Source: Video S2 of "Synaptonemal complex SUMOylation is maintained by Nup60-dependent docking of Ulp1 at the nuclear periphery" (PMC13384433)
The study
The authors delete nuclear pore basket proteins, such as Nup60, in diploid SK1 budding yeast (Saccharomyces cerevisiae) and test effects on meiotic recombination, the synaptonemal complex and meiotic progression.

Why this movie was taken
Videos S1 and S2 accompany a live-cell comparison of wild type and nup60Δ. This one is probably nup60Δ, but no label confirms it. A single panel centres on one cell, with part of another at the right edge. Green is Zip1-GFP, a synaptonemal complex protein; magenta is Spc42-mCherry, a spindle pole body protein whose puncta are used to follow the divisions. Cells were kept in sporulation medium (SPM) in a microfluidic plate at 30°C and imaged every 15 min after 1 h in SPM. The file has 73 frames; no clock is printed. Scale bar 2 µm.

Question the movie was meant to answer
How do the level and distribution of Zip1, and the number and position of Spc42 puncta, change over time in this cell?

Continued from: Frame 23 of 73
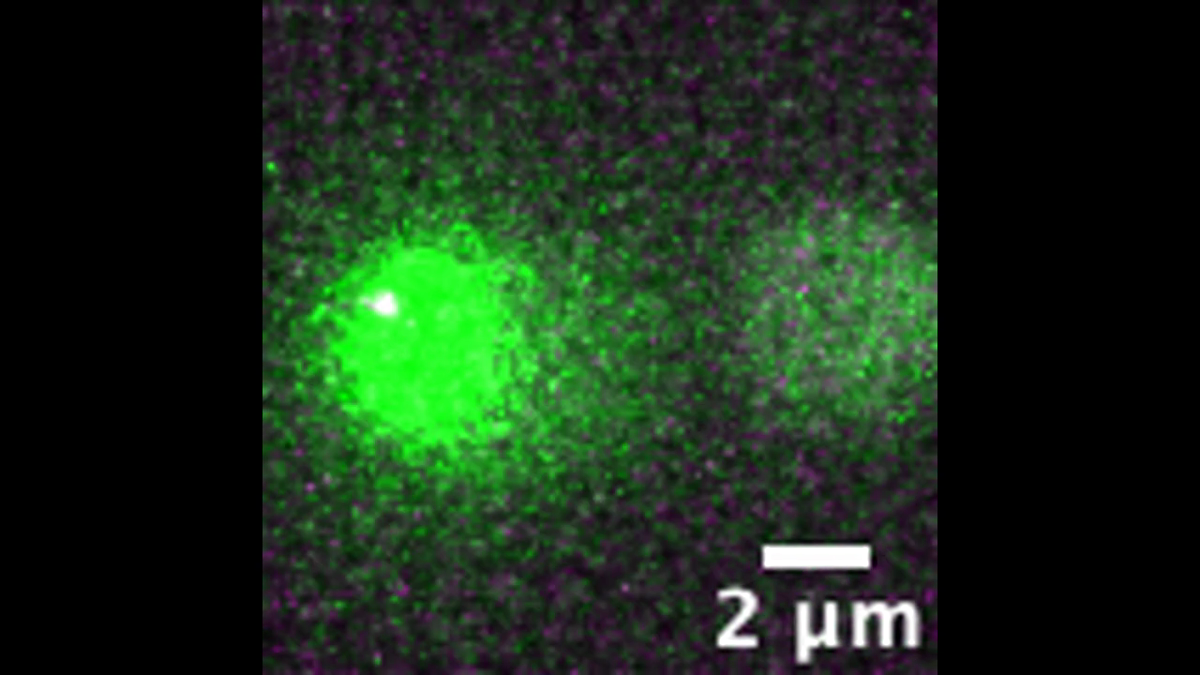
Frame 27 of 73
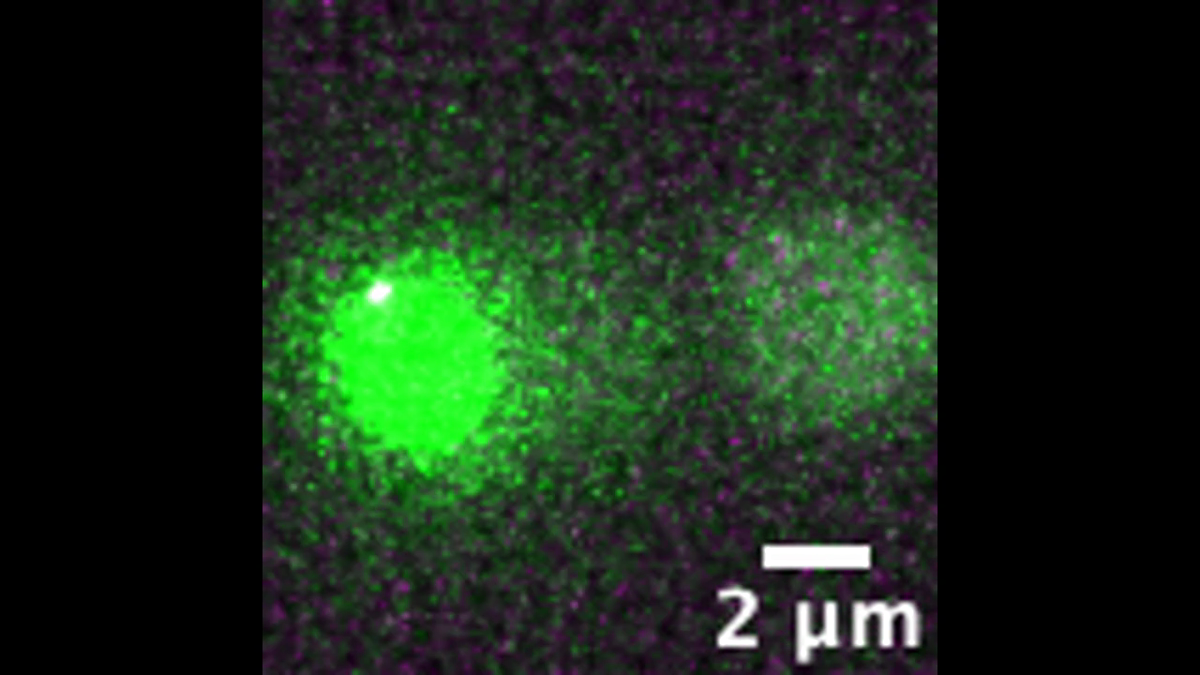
The cell spends a further hour, to 7.5 h in SPM, in a pachytene-like prophase, about 5 h after nuclear Zip1 appeared. Its saturated Zip1 domain stays near 3.2–3.5 × 3.7–4.0 µm and ends close to its starting size, so a plateau fits, though saturation hides modest gains or losses. The companion movie's cell, presumably wild type, gathers Zip1 at nearly the same time, by 2–2.25 h, but loses it between 6.25 and 6.5 h. This cell therefore holds Zip1 at least an hour longer. Late Ndt80 activation could cause that, for example if unrepaired breaks keep Mek1 checkpoint signalling on, but one cell of each, with unlabelled genotypes, cannot separate a mutant effect from ordinary cell-to-cell variation.

The nucleus probably keeps rolling in place. Spc42 travels about 1.8, 1.8, 0.8 and 1.6 µm in successive steps, circling from one rim of the domain to the far side and back, while the domain's centre shifts only 0.1–0.2 µm per step. Spc42 is one unit and is more compact from 7 h, about 0.5 × 0.4 µm, so a duplicated pair, if present, is not visibly drawing apart and no meiosis I spindle has separated its poles.

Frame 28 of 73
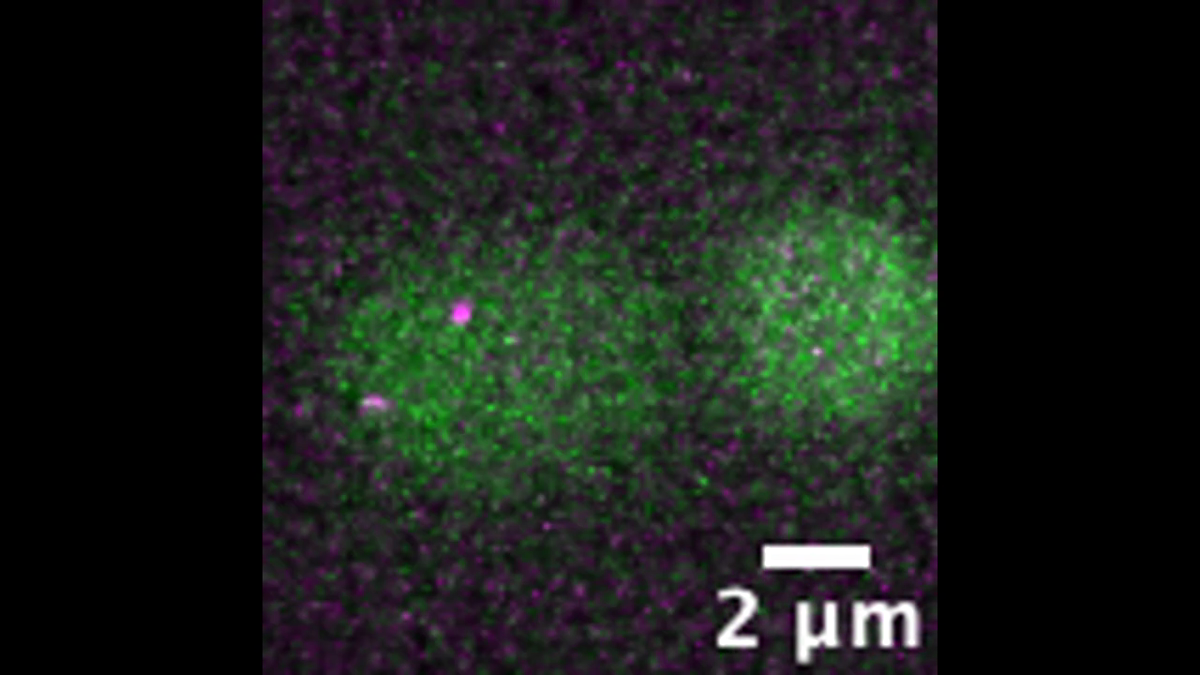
The cell has left prophase and built a meiosis I spindle: between 7.5 and 7.75 h in SPM its nuclear Zip1 collapses to a faint, cell-wide glow and Spc42 resolves into two foci about 2.3 µm apart. Known wiring links these: Ndt80 induces the polo kinase Cdc5, which drives synaptonemal complex disassembly, and M-phase cyclins, whose CDK activity promotes spindle pole separation. Neither regulator is labelled, and the order within these 15 min is unseen.

Zip1 was probably degraded rather than merely released, since spreading such a bright pool through the cell should leave a stronger glow. The neighbour has not dimmed, so weaker illumination is not the cause.

The pole spacing fits a metaphase I or early anaphase I spindle, but chromosomes are not visible. The appearance of two poles so soon supports earlier duplication. If a checkpoint caused the long hold, it has now been satisfied or bypassed.

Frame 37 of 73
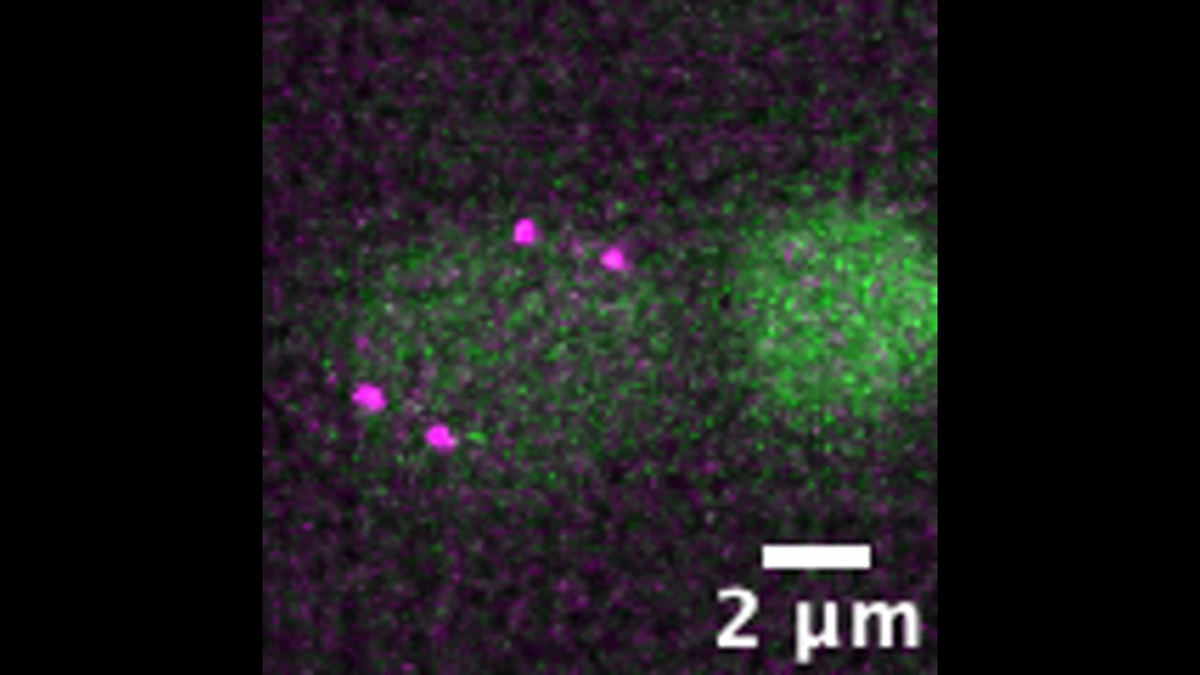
The cell completes both meiotic divisions' pole movements between 7.75 and 10 h in SPM. The meiosis I spindle lengthens first: its two Spc42 poles go from about 2.4 µm apart to 3.5 µm at 8 h and 6.7 µm at 8.25 h, reaching opposite ends of the cell, as in anaphase I. By 8.5 h they are only about 1.9 µm apart, with a weak satellite beside one. The long spindle has probably disassembled and let the poles draw together inside the still undivided nucleus that budding yeast keeps between divisions, though tilt can shorten the distance too. By 8.75 h there are four foci, so both spindle pole bodies have duplicated without another S phase, as meiosis II requires.

The four lie within about 2.5 µm at 8.75–9 h, as short metaphase II spindles would. By 9.5 h two foci sit at each end of the cell, about 6 µm apart, fitting two roughly parallel spindles elongating in anaphase II; separation falls to about 4.5 µm at 10 h. The foci also brighten between 8 and 9.5 h. In other work Spc42 rises in four-focus cells, perhaps as the bodies mature for spore formation (PMC5266553).

Zip1 never returns to the nucleus, and the residual glow fades while the neighbour's does not, so pachytene exit was irreversible. The companion movie's presumed wild-type cell keeps the same rhythm, with long-spindle poles about 0.5 h and four foci about 1 h after two appear. Chromosome segregation itself is unseen.

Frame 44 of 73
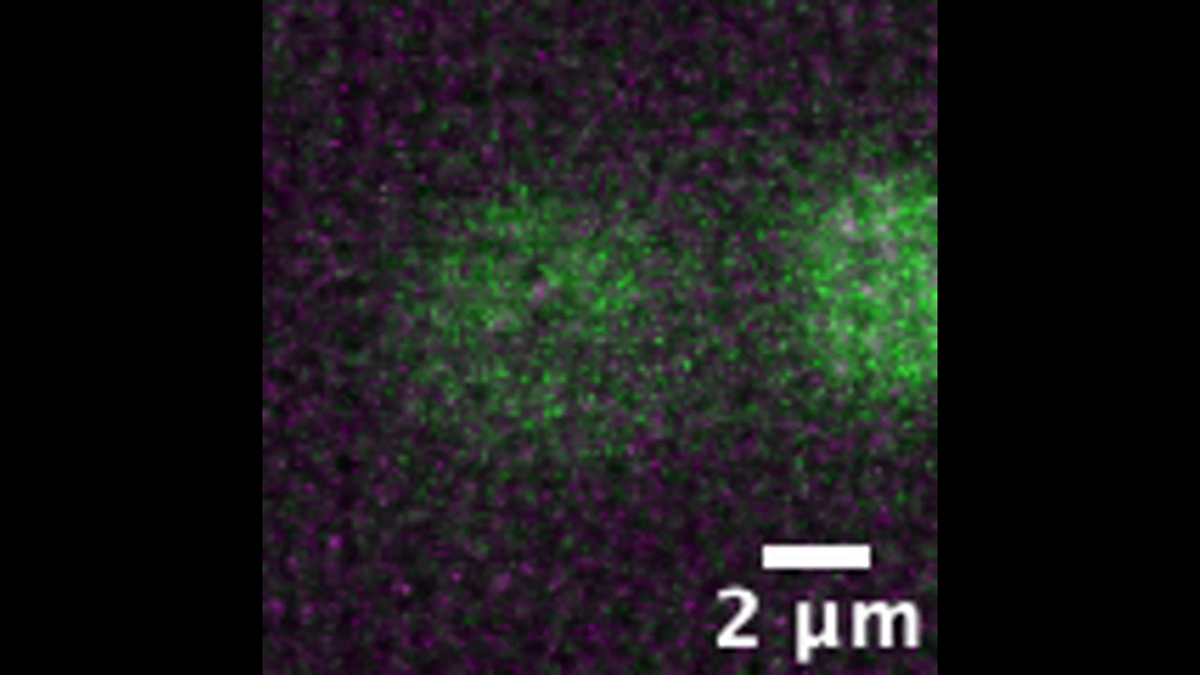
The cell has probably finished the divisions and is turning to spore formation. Its separated spindle pole pairs draw inward, from about 4.5 to 3.7 µm apart by 10.25 h in SPM, when one pair merges in projection. By 10.5 h two small Spc42 foci, about 1 µm apart, lie nearer the middle with at most faint traces of the others, and by 11 h none stands out. This inward movement fits meiosis II spindle disassembly and four nuclei packing into an ascus.

The loss is faster than gradual bleaching would predict. The companion movie's presumed wild-type cell loses its four bright foci at the same stage, soon after the pairs separate, so this dimming is probably part of the programme rather than a chance defocus in one cell. Turnover of spindle pole components after prospore membranes close, or bodies turning into another focal plane as spores pack, could produce it; spores normally inherit a spindle pole body. Only weak central smears appear from 11.25 h, too dim to count.

The residual glow, without a single nuclear concentration, becomes patchier from about 11.25 to 11.75 h, while the cell keeps its size of roughly 5 × 7 µm. Packaging of cytoplasm into spores could cause this, but no spore membrane or wall is visible, so spore formation remains unproven.

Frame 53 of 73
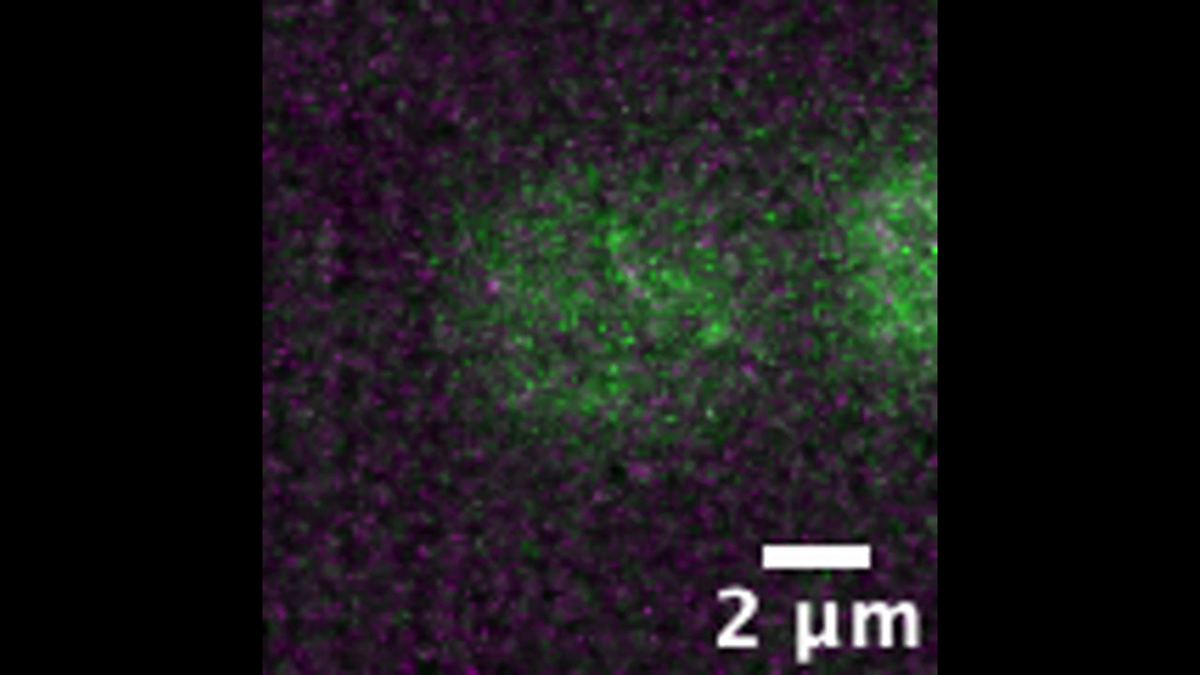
The cell is probably packaging its four meiotic products into spores. Its residual glow, patchy at 11.75 h in SPM, resolves by about 13–13.5 h into three vague lobes spaced roughly 2 µm apart, two side by side and one beneath. Spores in a yeast tetrad have about this size and spacing, and a fourth could lie out of focus. In sporulating yeast, prospore membranes grow from the meiosis II spindle pole bodies and enclose the nuclei, then walls form. Neither layer is visible here, and the lobes blur again by 14 h, so spore formation is better supported but unproven.

Faint Spc42 spots come and go: two about 1 µm apart at 12.25 h, weaker at 12.5 h, and two about 2.3 µm apart at 13.25 h, each in a lobe, as inherited spindle pole bodies would be. They cannot be followed through every time point, but they favour dim or out-of-focus bodies over complete loss.

One lobe contains a brighter patch in the Zip1 channel from about 12.5 h, with almost no counterpart in the Spc42 channel. It could be a little residual Zip1-GFP or a green-biased autofluorescent body, and it is far below the prophase signal, so Zip1 is not reassembling. The rest of the lobed glow may be mostly autofluorescence. The neighbour still shows no nuclear Zip1 and no sign of divisions.

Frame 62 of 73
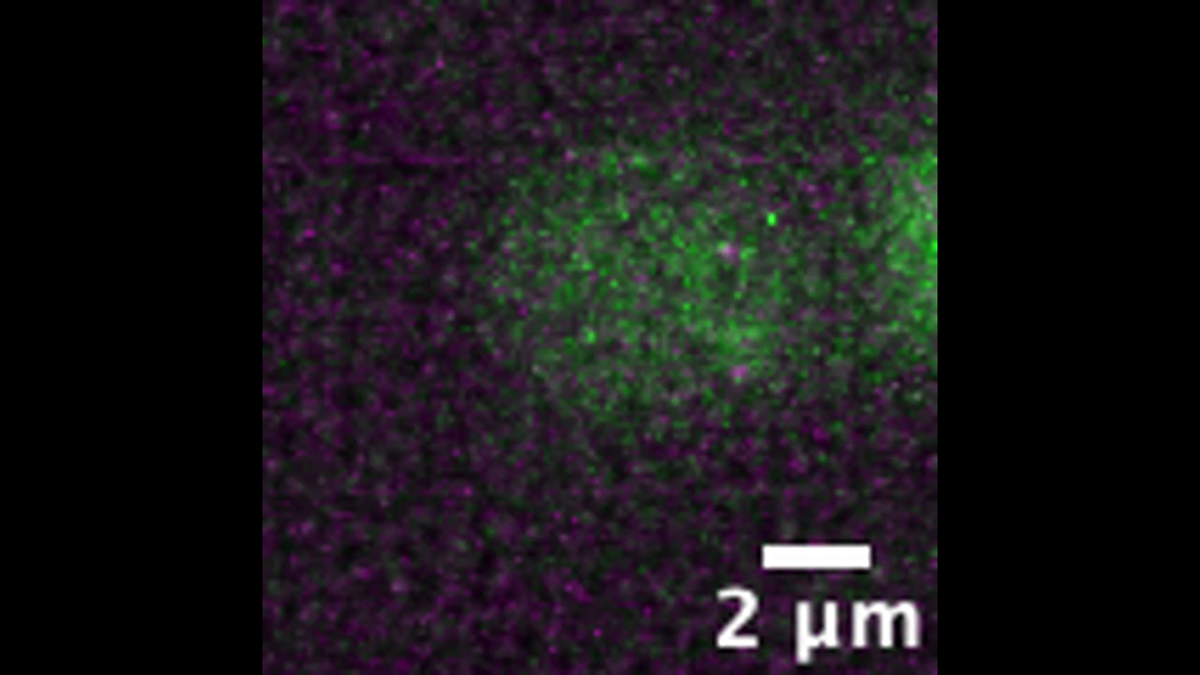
The cell's meiotic products seem to be settling as a quiet tetrad, and they probably still carry their spindle pole bodies. At 14.25 h in SPM one Spc42 focus becomes clear again, with a fainter one on the far side of the cell. From 14.5 h a second focus recurs about 2 µm from the first, and both can be found through 16.25 h, though one or the other is weak at several time points. This spacing fits one spindle pole body per neighbouring spore, so the disappearance near 11 h was mostly dimming or defocus rather than loss. All four cannot be counted, and no spore wall is visible.

The line joining the two clearer foci turns slowly from diagonal to nearly perpendicular to the cell's long axis, while the third spot shifts in the same rotational sense. The ascus or its packed spores are therefore probably turning slightly, without the rapid swings of prophase.

Beside one focus, the weak patch in the Zip1 channel persists, under 1 µm across, and is dimmer by 16.25 h. It could be a little residual Zip1 or autofluorescence, and is far too weak to suggest renewed synapsis.

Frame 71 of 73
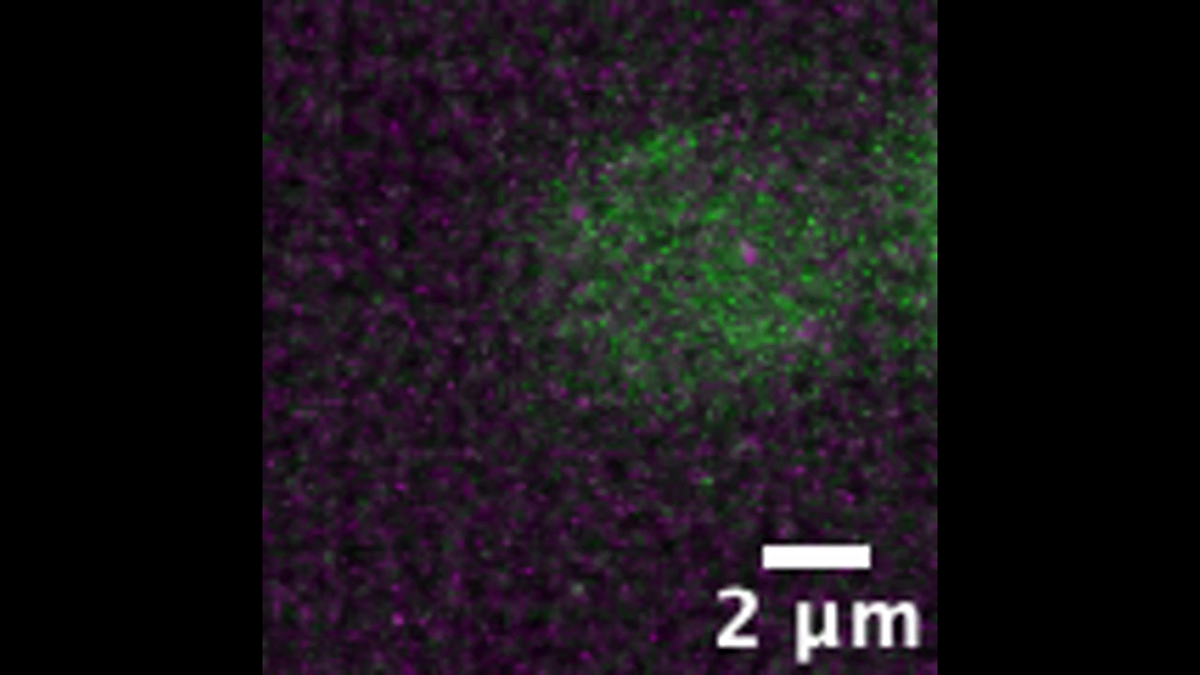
The meiotic products remain quiet: from 16.25 to 18.5 h in SPM the cell starts no new division and rebuilds no nuclear Zip1, as expected of a settled tetrad. One Spc42 focus persists, sometimes weakly, and drifts only about 0.4 µm in over 2 h, roughly as far as the cell's glow shifts. This spindle pole body is therefore carried with its spore or ascus rather than driven about as in prophase.

Its partner, about 2 µm away, recurs until 17.25 h, when it is briefly the brighter of the two, then is weak or absent for an hour. At 18.5 h a faint spot again lies about 1.9 µm from the persistent focus, and another about 3.4 µm away across the cell. These probably represent dim bodies moving through focus, but they cannot be tracked or counted as four.

The weak patch in the Zip1 channel recurs until about 17.5 h, then blends into the broader glow. Residual Zip1 or autofluorescence remains possible. Spore walls are still not visible.

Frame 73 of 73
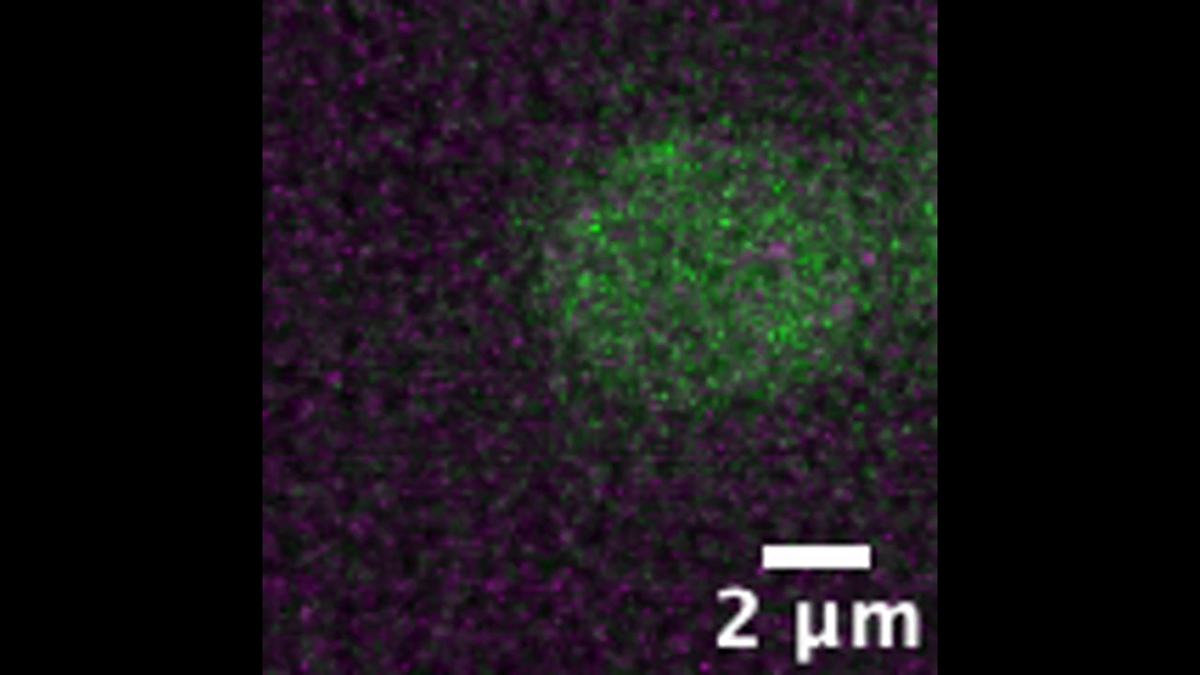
The meiotic products stay settled to the end of the recording at 19 h in SPM, with no new division and no renewed Zip1 concentration in a nucleus. The persistent Spc42 focus and the fainter one beside it move about 0.6 and 0.8 µm in broadly the same direction and stay 1.7–1.9 µm apart, though the fainter one is barely seen at 18.75 h, while the spot across the cell barely shifts. A fourth faint spot appears near the cell's edge at 19 h only. Spindle pole bodies in adjoining spores moving slightly within the ascus could produce this. Their continued presence favours inherited bodies, but one late appearance is not enough to count four. The cell's glow looks slightly stronger and better outlined, most simply through a focus change.

Overall, this cell gathers nuclear Zip1 from about 2.25 h, holds it until 7.5 h, and loses it by 7.75 h as two poles appear; the poles reach opposite ends at 8.25 h and four follow by 8.75 h. If it is nup60Δ, Zip1 loading, its removal and both rounds of pole separation can proceed without Nup60. Its exit is about 1.25 h later than in the companion movie's presumed wild-type cell. A delay of about an hour in the first division is known for nup2Δ and for a partial NUP60 deletion (PMC9071577), but two cells of unlabelled genotype cannot establish one here, and synapsis quality and viable spores remain unshown.

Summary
Starved diploid yeast pair and recombine homologous chromosomes in prophase I, while Zip1 zips them together. Ndt80 activation is known to end this state: Cdc5 promotes Zip1 removal and CDK promotes spindle assembly. Here Zip1 was diffuse at 1 h in SPM, became patchy in the nucleus by about 2.25 h, and filled most of it by 3.5–4 h. The cell held this pachytene-like state until 7.5 h, while its single Spc42 unit repeatedly swung around the Zip1 domain, probably because the nucleus was rolling. By 7.75 h nuclear Zip1 had collapsed and two poles lay about 2.4 µm apart, indicating a meiosis I spindle. At 8.25 h the poles were 6.7 µm apart at opposite ends of the cell, as in anaphase I; by 8.5 h they had drawn back together. Four foci followed by 8.75 h, and two pairs lay about 6 µm apart by 9.5 h, fitting anaphase II. Spc42 dimmed by 11 h; vague lobes near 13 h and faint recurring foci later suggest a tetrad. Neither chromosome segregation nor spore walls were visible.

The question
The movie answers this partly. Zip1 timing is clear: diffuse (frame 1), patchy (6–7), lobed (9), nearly continuous (11–13), sustained until 27, then lost by 28 without returning to a nucleus. Saturation hides its plateau level and individual complexes, so synapsis cannot be judged. Spc42 counts are clear through the divisions: one unit through 27, two at 28, two at opposite cell ends at 30, four by 32, and separated pairs at 35. Foci are lost to view by 41, and later ones (42–73) are too faint to count. Spc42 positions are projected and sampled every 15 min, so true paths are unknown. The companion movie, presumably wild type, shows one cell that gathers Zip1 at nearly the same time but loses it by 6.5 h, then reaches the long meiosis I spindle and four foci at the same intervals (about 0.5 and 1 h after pole separation). The main difference is therefore about an hour more Zip1-positive prophase here, with bright meiosis II foci also lasting longer. A first division about an hour late is known for nup2Δ and a partial NUP60 deletion (PMC9071577), but genotypes are unlabelled and one cell of each cannot show an effect.

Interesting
1. The nucleus seems to roll in place for hours: Spc42 often crosses the Zip1 domain by 1–2 µm per step while its centre barely moves. Spc42 also shifts around the Zip1 domain in the companion cell. Telomere-led actin pulling is a plausible cause, although minutes-long imaging elsewhere found whole-nucleus motion rare and left longer times open (PMC8656277). Confidence is moderate; image every few seconds with a pore marker, and compare csm4Δ or ndj1Δ and latrunculin-treated cells.

2. The Zip1 domain widens after its gaps close, from about 2.4 µm at 4 h to roughly 3.3 × 3.8 µm by 6.5–7.5 h. The companion cell's domain grows at a similar rate, so this is not peculiar to the longer prophase here. Full-length complexes are known to keep adding Zip1 in pachytene arrest (PMC3469433); an unassembled pool, nuclear swelling or blur from saturation could add to it. Confidence in continued accumulation is low to moderate; measure unsaturated Zip1-GFP with an envelope marker, and spread chromosomes to see assembled Zip1.

3. Spc42 is round, about 0.45 µm, before Zip1 loads, and is often elongated or faintly two-lobed from about 3.75 h, hours before the poles separate; it is compact again at 7–7.5 h, just before they do. Spindle pole bodies may already be duplicated but held together and seen at changing angles, with CDK activation limiting separation. Confidence is low to moderate, because motion blur also fits and the lobes do not draw apart gradually; use super-resolution or electron microscopy, and induce Ndt80 at a chosen time.

